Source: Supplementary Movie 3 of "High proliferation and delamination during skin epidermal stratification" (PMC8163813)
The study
The authors ask how the developing epidermis goes from a single layer of cells to many layers, and whether the orientation of cell division in the basal layer (the layer next to the dermis) is linked to this. They use mouse mutants, cultured skin, live imaging and tissue growth measurements.

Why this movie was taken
It is part of the live imaging of unmutated skin. Lateral skin from E13.5 embryos carrying CAG::H2B-EGFP was allowed to form rolls and embedded in agarose or Matrigel, so that the depth of the skin lies in the image plane. It was filmed by confocal or two-photon microscopy between E13.5 and E14.5. Grey shows nuclei (histone H2B-EGFP). Yellow dots were added by the authors to mark what they followed. Single panel, one frame every 7 min, 46 frames, no printed clock. Scale bar 10 µm. The layers and the epidermal-dermal border are not labelled in the frames.

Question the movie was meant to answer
How do the position and behaviour of a marked epidermal cell change over time, relative to its neighbours and the tissue layers?

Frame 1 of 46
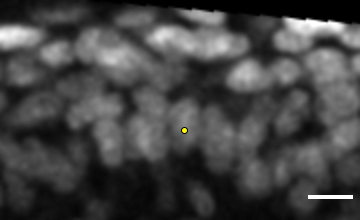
The embryonic epidermis at E13.5 is just becoming a multilayered tissue. Basal cells sit on the basement membrane above the dermis and proliferate; cells above them begin differentiating, and a flat periderm covers the surface. A basal cell could supply the upper layers by dividing with its spindle perpendicular to the basement membrane, placing one daughter above, or by detaching and moving up, with crowding in the growing basal layer as one possible driver. Following one cell in depth can help separate these routes. H2B-EGFP reports chromatin, so it shows nuclear position, shape and mitosis, but not cell borders or basement membrane contact.

At the start, the tissue already has several tiers of nuclei. Flattened nuclei near the surface are probably periderm and upper suprabasal cells, with rounder nuclei below them. Deeper still, upright oval nuclei stand side by side, as expected of tightly packed, columnar basal cells, and the sparser nuclei beneath are probably dermal. The marked cell belongs to this upright row: its nucleus, roughly 7 by 12 µm, is elongated along the depth of the skin, with neighbours close on both sides. Its chromatin is diffuse, without a metaphase plate or paired daughter chromatin masses, so it is most likely in interphase and probably still basal.

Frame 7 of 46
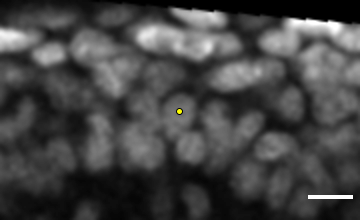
The marked cell's nucleus is moving toward the surface relative to its basal neighbours, without visible signs of mitosis. Over about 42 min its lower end withdraws from the row and the nucleus rounds up, its centre rising by roughly 2 to 3 µm, while the lower ends of the adjacent upright nuclei stay at about the same depth or sink slightly. That makes bulk tissue drift an unlikely explanation.

From about frame 4 another nucleus emerges at its lower edge, and it now lies directly beneath as a separate, rounded body. The chromatin of the marked nucleus stays diffuse at each time point, with no metaphase plate or separating chromatin masses, so the lower nucleus is more likely a neighbour slipping into the vacated space, or into the image plane, than a new daughter.

This could be early delamination, perhaps helped by crowding. However, nuclei can also shift within a columnar cell, so the cell may still contact the basement membrane.

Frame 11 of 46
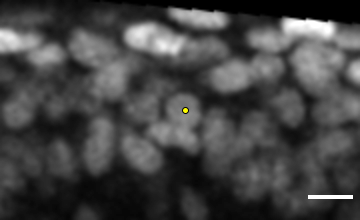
The marked cell's nucleus keeps its raised position, but its ascent is not steady. It dips about 1.2 µm back toward the dermis at frame 8, lengthening along the depth axis, then returns by frame 10 to about its frame 7 level and rounds up to roughly 7 to 8 µm across. This reversible shift suggests that the nucleus can still slide within an elongated cell, so frame 7 alone did not show that the cell had left the basement membrane.

The chromatin beneath spreads sideways to about 11 µm, and its lower edge shifts upward. At frame 10 its brightest part is a band of roughly 10 by 3 µm, clearly brighter than other basal nuclei, which splits into two lobes side by side by frame 11. A neighbouring nucleus squeezed under the marked one, or two overlapping nuclei, could produce this; a metaphase plate seen for one frame cannot be excluded, but no separated daughters appear. The marked cell's own chromatin stays diffuse, so its position still needs no division of that cell to explain it.

Other cells may be dividing: a nucleus near basal level several cells away shows ring-like chromatin at frames 8 and 9, and near the surface bright chromatin forms clumps at frame 9 and an arc, then a short bright mass, at frames 10 and 11.

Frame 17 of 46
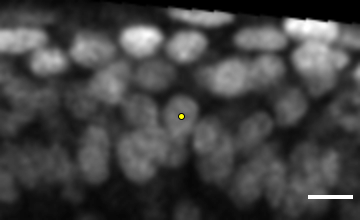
The marked cell has not moved farther up; over 42 min its nucleus lengthens back toward the dermis. Its upper edge stays nearly still while its lower end extends between the basal neighbours, so it grows from about 7.5 to 9.5 µm in depth and tapers below. Its centre sinks about 1.5 µm, but nearby upright nuclei sink similarly or more, so its rank in the tissue is held. This fits a cell still wedged among basal cells, perhaps keeping a basal process, although H2B cannot show one.

The two-lobed chromatin beneath resolves into a smooth oval nucleus by frame 14, then shifts sideways to overlap the adjacent basal nucleus, which supports neighbours jostling rather than a daughter of the marked cell.

Division does seem to occur elsewhere. Near the surface, compact chromatin becomes clumpy at frame 13 and smooth at 14, suggesting mitotic exit with any sister unresolved. Among distant deep nuclei, a bright bar at frames 15 and 16 is probably a metaphase plate; its upright orientation would imply a spindle roughly parallel to the layer.

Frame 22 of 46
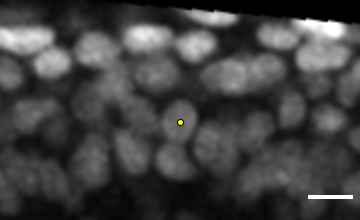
The marked cell keeps its place while the basal neighbours beneath it rearrange. Its nucleus rises about 1 µm by frame 18, then sinks 2 to 2.5 µm by frame 22, ending as a smooth upright oval. Nearby basal nuclei also settle by roughly 1 µm, so part of the final descent may be local tissue movement, and the cell has made no lasting progress toward the surface.

The overlapping basal nuclei below separate at frame 21, and by frame 22 one lies directly under the marked nucleus. Both stay diffuse, so this looks like neighbours sliding apart rather than dividing. The marked nucleus now sits a tier above, but a thin process could still reach the basement membrane.

At a similar depth several cells away, a cell probably divides: ring- and bar-like chromatin gives way at frame 20 to one compact mass, which swells and decondenses by frame 22. Its sister is unresolved, so the division axis remains uncertain, but proliferation is apparently not confined to the deepest row.

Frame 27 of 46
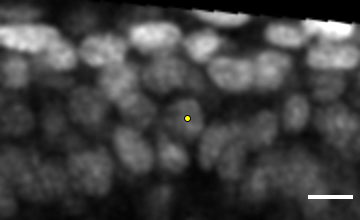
The marked cell is holding its place a tier above the basal row while its nucleus rounds up. Over 35 min the nucleus shortens in depth and widens, from an oval of roughly 7 by 9.5 µm to about 8 by 8.5 µm by frame 26. It rises about 1 µm while the neighbouring basal nuclei stay near their depth; most of its sideways shift is shared with the tissue. That rise is no larger than earlier reversals, so it does not show detachment. The loss of elongation suggests less lateral squeezing, though a basal process could persist. Its chromatin stays diffuse.

The nucleus beneath becomes smaller and wedge-shaped at frame 26, briefly opening a gap below the marked one. It is probably tilting or slipping partly out of the plane; no paired masses suggest division.

Several cells away, the probable post-mitotic nucleus widens from about 7 to 9 µm by frame 24 and dims, supporting recent division above the deepest row.

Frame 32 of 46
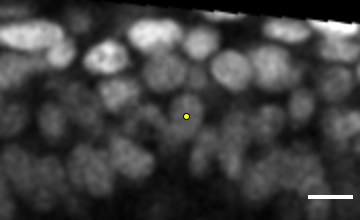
The marked cell keeps its intermediate position, but its nucleus tilts or slides partly out of this optical section before returning, while the basal layer beneath it continues to rearrange. At frames 28 and 29 only a smaller, dimmer profile remains, shifted about 1.5 µm sideways; at frame 30 a large, faint, slanted oval appears, and by frame 32 it has regained its brightness as an upright oval about 9.5 µm deep. Nearby basal nuclei keep their brightness, so bleaching does not explain the fading. The small changes in apparent depth here are therefore unreliable, and continuity through this gap rests partly on the authors' mark. By frame 32 the nucleus is within about 0.5 µm of its frame 27 depth, and no condensed chromatin is seen.

The small nucleus directly beneath narrows to a wedge at frame 31 and leaves this plane by frame 32. It probably slipped out of the plane, since no paired masses replace it. The vacated space shows that lying a tier up does not require a nucleus underneath, and a basal process could still pass through it.

Nearer the surface, a cell probably enters mitosis: its chromatin becomes clumpy at frame 29, a compact oblique bar at 30, then irregular and finally ring-like. This could be a plate turning, or mitotic exit with one daughter hidden; no separated sisters are visible. A nucleus beside the marked one looks fragmented at frame 31, but it is too faint to distinguish mitosis from cell death.

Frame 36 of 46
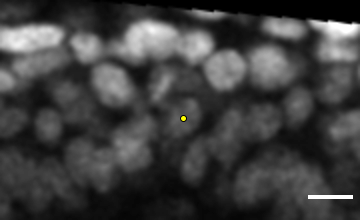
The marked cell still makes no lasting move outward, while an unmarked neighbour just above it, toward the surface, probably enters mitosis. The neighbour's nucleus, evenly diffuse at frame 33, becomes mottled at 34, breaks into bright clumps at 35 and forms a narrow bar at 36, consistent with chromosomes condensing and gathering toward a metaphase plate. The bar runs obliquely along the depth axis. If it is a plate seen edge-on, the spindle would lie closer to parallel with the layer than perpendicular, but a single frame does not show that the alignment is settled. This suggests that the upper tiers can add cells through their own divisions; other work finds that the first suprabasal cells at E14.5 proliferate about as much as basal cells (PMC12331242).

The marked nucleus rises about 0.3 µm, sinks about 1 µm by frame 35, then partly recovers. It stays diffuse, and a basal nucleus shifts partly beneath it, so local jostling remains likely.

Nearer the surface, the ring-like nucleus of frame 32 gives way at 33 to two smaller bodies at similar depth, 7 to 8 µm apart. They may be daughters, but already look smooth, so neighbours entering the plane remain possible.

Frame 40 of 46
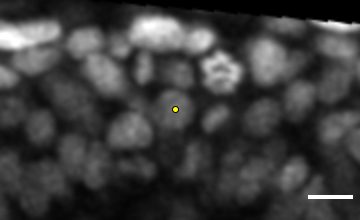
Three unmarked cells around the marked one are now in mitosis or probably so, at different depths, so the epidermis is adding cells both beside and above it. One suprabasal neighbour, diffuse at frame 36, condenses into thick clumps by frame 38 and forms a rosette by frame 40, as in prometaphase. Beside the marked cell, a nucleus near basal level becomes mottled, then an irregular band at frames 38 and 39, and finally a compact oblique bar about 4 µm nearer the surface. That bar is a metaphase plate or one anaphase set; no sister is resolved. The neighbour dividing above loses its bar for clumps and an arc, then shows a small upright mass, possibly one anaphase set, so its chromosomes were probably still shifting at frame 36.

The marked nucleus stays diffuse and rounds to about 8.5 µm. It rises about 1.6 µm, but nuclei nearer the surface shift outward by a similar 1 to 2 µm, so most of this is shared tissue movement rather than a further step of its own. The small basal nucleus below it stays put, widening that gap. On its other side, a larger, deeper nucleus rises by about 3 µm and rounds up, so another cell may be changing level, although it overlapped a second nucleus at frame 36. Detachment of the marked cell remains unproven.

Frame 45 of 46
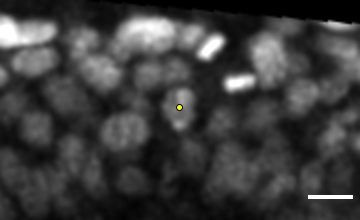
The marked cell is now entering mitosis a tier above the basal row, so it left that row's level before dividing but kept the ability to proliferate. Its round nucleus, about 8.5 µm across at frames 41 and 42, swells to about 9 µm and becomes mottled at 43, and gives way at 44 to an oblique bar about 10 by 3 µm, as condensed chromosomes gather. At 45 they form a broader upright oval, about 9 by 5.5 µm, probably a plate turning or tilting, so its division axis is not yet set. The rounding seen since about frame 39 was probably, at least partly, preparation for mitosis. A basal process could still persist.

The suprabasal neighbour completes chromosome segregation: its plate turns from nearly parallel to the surface at 42, opens into two sets about 5 µm apart at 44, and by 45 these are compact and about 10 µm apart. Their axis is oblique, placing one daughter nearer the surface. The bar beside the marked cell decondenses from 41, indicating mitotic exit. So does the small mass above, now beside a similar nucleus at the same depth that may be its sister, although a diffuse nucleus already lay near there before the mass appeared; if they are sisters, that cell divided roughly parallel to the layer.

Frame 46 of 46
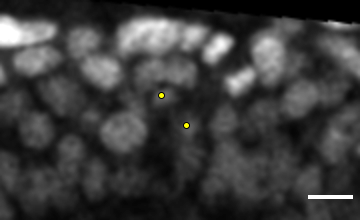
The marked cell has probably divided a tier above the basal row, so its earlier change of level did not need a division of its own. Within 7 min its condensed chromatin gives way to two faint bodies, marked by the authors as daughters, about 9 µm apart on an axis oblique to the surface. One lies nearer the surface, the other toward the basal nuclei. Both are no brighter than interphase nuclei nearby, unlike the compact, bright sets of the suprabasal neighbour, so most of the condensed chromatin probably lies out of this plane. The line joining them also runs almost along the bar seen at frame 44, not across it as a simple separation of that plate would give. Either the plate turned by a large angle within 14 min, as frame 45's broad oval may hint, or the projection hides the true axis. Spindle angle and mitotic stage therefore remain uncertain.

The suprabasal neighbour's two chromatin sets dim slightly and sit closer, about 8.5 µm apart, as in telophase.

Overall, this cell fits delamination followed by division, with upper-tier divisions also adding cells. H2B cannot exclude a persisting basal process, and the movie ends before the daughters' final layers are known.

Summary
The E13.5 epidermis is thickening while many of its cells still divide, including cells above the basal row. At the start, the marked cell's nucleus stood upright among crowded basal neighbours. By 42 min (frame 7) it had risen 2 to 3 µm relative to them and rounded up, with its chromatin diffuse, so no division of its own explained the rise. From 49 to about 250 min it moved up and down by about 1 to 2 µm while basal nuclei shifted beneath it, but it never returned to its starting depth in the row. At 189 to 203 min (frames 28 to 30) it partly left the imaged plane. The lasting change of level therefore came early, and what followed was jostling without further progress; crowding may have driven the exit, but nothing here reports force. Mitotic figures appeared in other cells throughout, and from about 230 min several cells above and beside the marked one divided; one suprabasal cell segregated its chromosomes by 308 min. The marked cell's chromatin condensed at 294 to 301 min and had probably separated by 315 min (frame 46), on an axis that looks oblique to the surface.

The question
The movie answers this partly. The marked cell moves from the basal row to a tier above it while in interphase (frames 1 to 7), holds that tier despite reversals (frames 8 to 42), then condenses its chromosomes and probably divides there (frames 43 to 46). The order is fairly clear: the change of level comes first and division follows, so a perpendicular division during the movie did not place it there. The early rise fits the 30 to 60 min that delamination takes in E16.5 skin (PMC13120672), and division afterwards fits the proliferation of the first suprabasal cells at E14.5 (PMC12331242). Complete detachment is not shown, because H2B-EGFP reveals neither cell borders nor basement membrane contact. A basal cell that raised its nucleus to divide, keeping a basal process, could look similar. The daughters' signals are weak, and their final layers are unknown. One cell cannot show how common this route is.

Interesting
First, the marked nucleus repeatedly reverses (frames 8, 17, 22 and 35) after its early rise. It may slide inside a cell still tethered by a basal process, or be jostled by neighbours. Delaminating cells at E16.5 do show a narrow basal process (PMC13120672), but here the tether is a guess. Mosaic membrane labelling with a basement membrane marker, or severing the process by laser, would test it.

Second, several cells close to the marked one, at different depths, enter mitosis within about 80 min (frames 34 to 46). Shared stretch or a local signal might coordinate them, but mitotic figures also appear earlier elsewhere (for example frames 13, 15, 18 and 29 to 31), so chance is plausible with so few cells. Mapping mitoses in large 3D movies against randomized positions, then altering tissue tension, would test this.

Third, early plate angle predicts daughter position poorly. The suprabasal neighbour's plate turns before its chromosomes separate obliquely (frames 42 to 45), and the marked cell's bar at frame 44 lies almost along, not across, the line joining its presumed daughters at 46. The final axis may be set late by cell shape or packing; in E16.5 basal cells, many oblique anaphases still reorient during telophase (PMC6959978). The neighbour's turn is moderately certain in this single plane, the marked cell's is not. 3D imaging of spindle poles and cell outlines, with daughters tracked for longer, would test it.

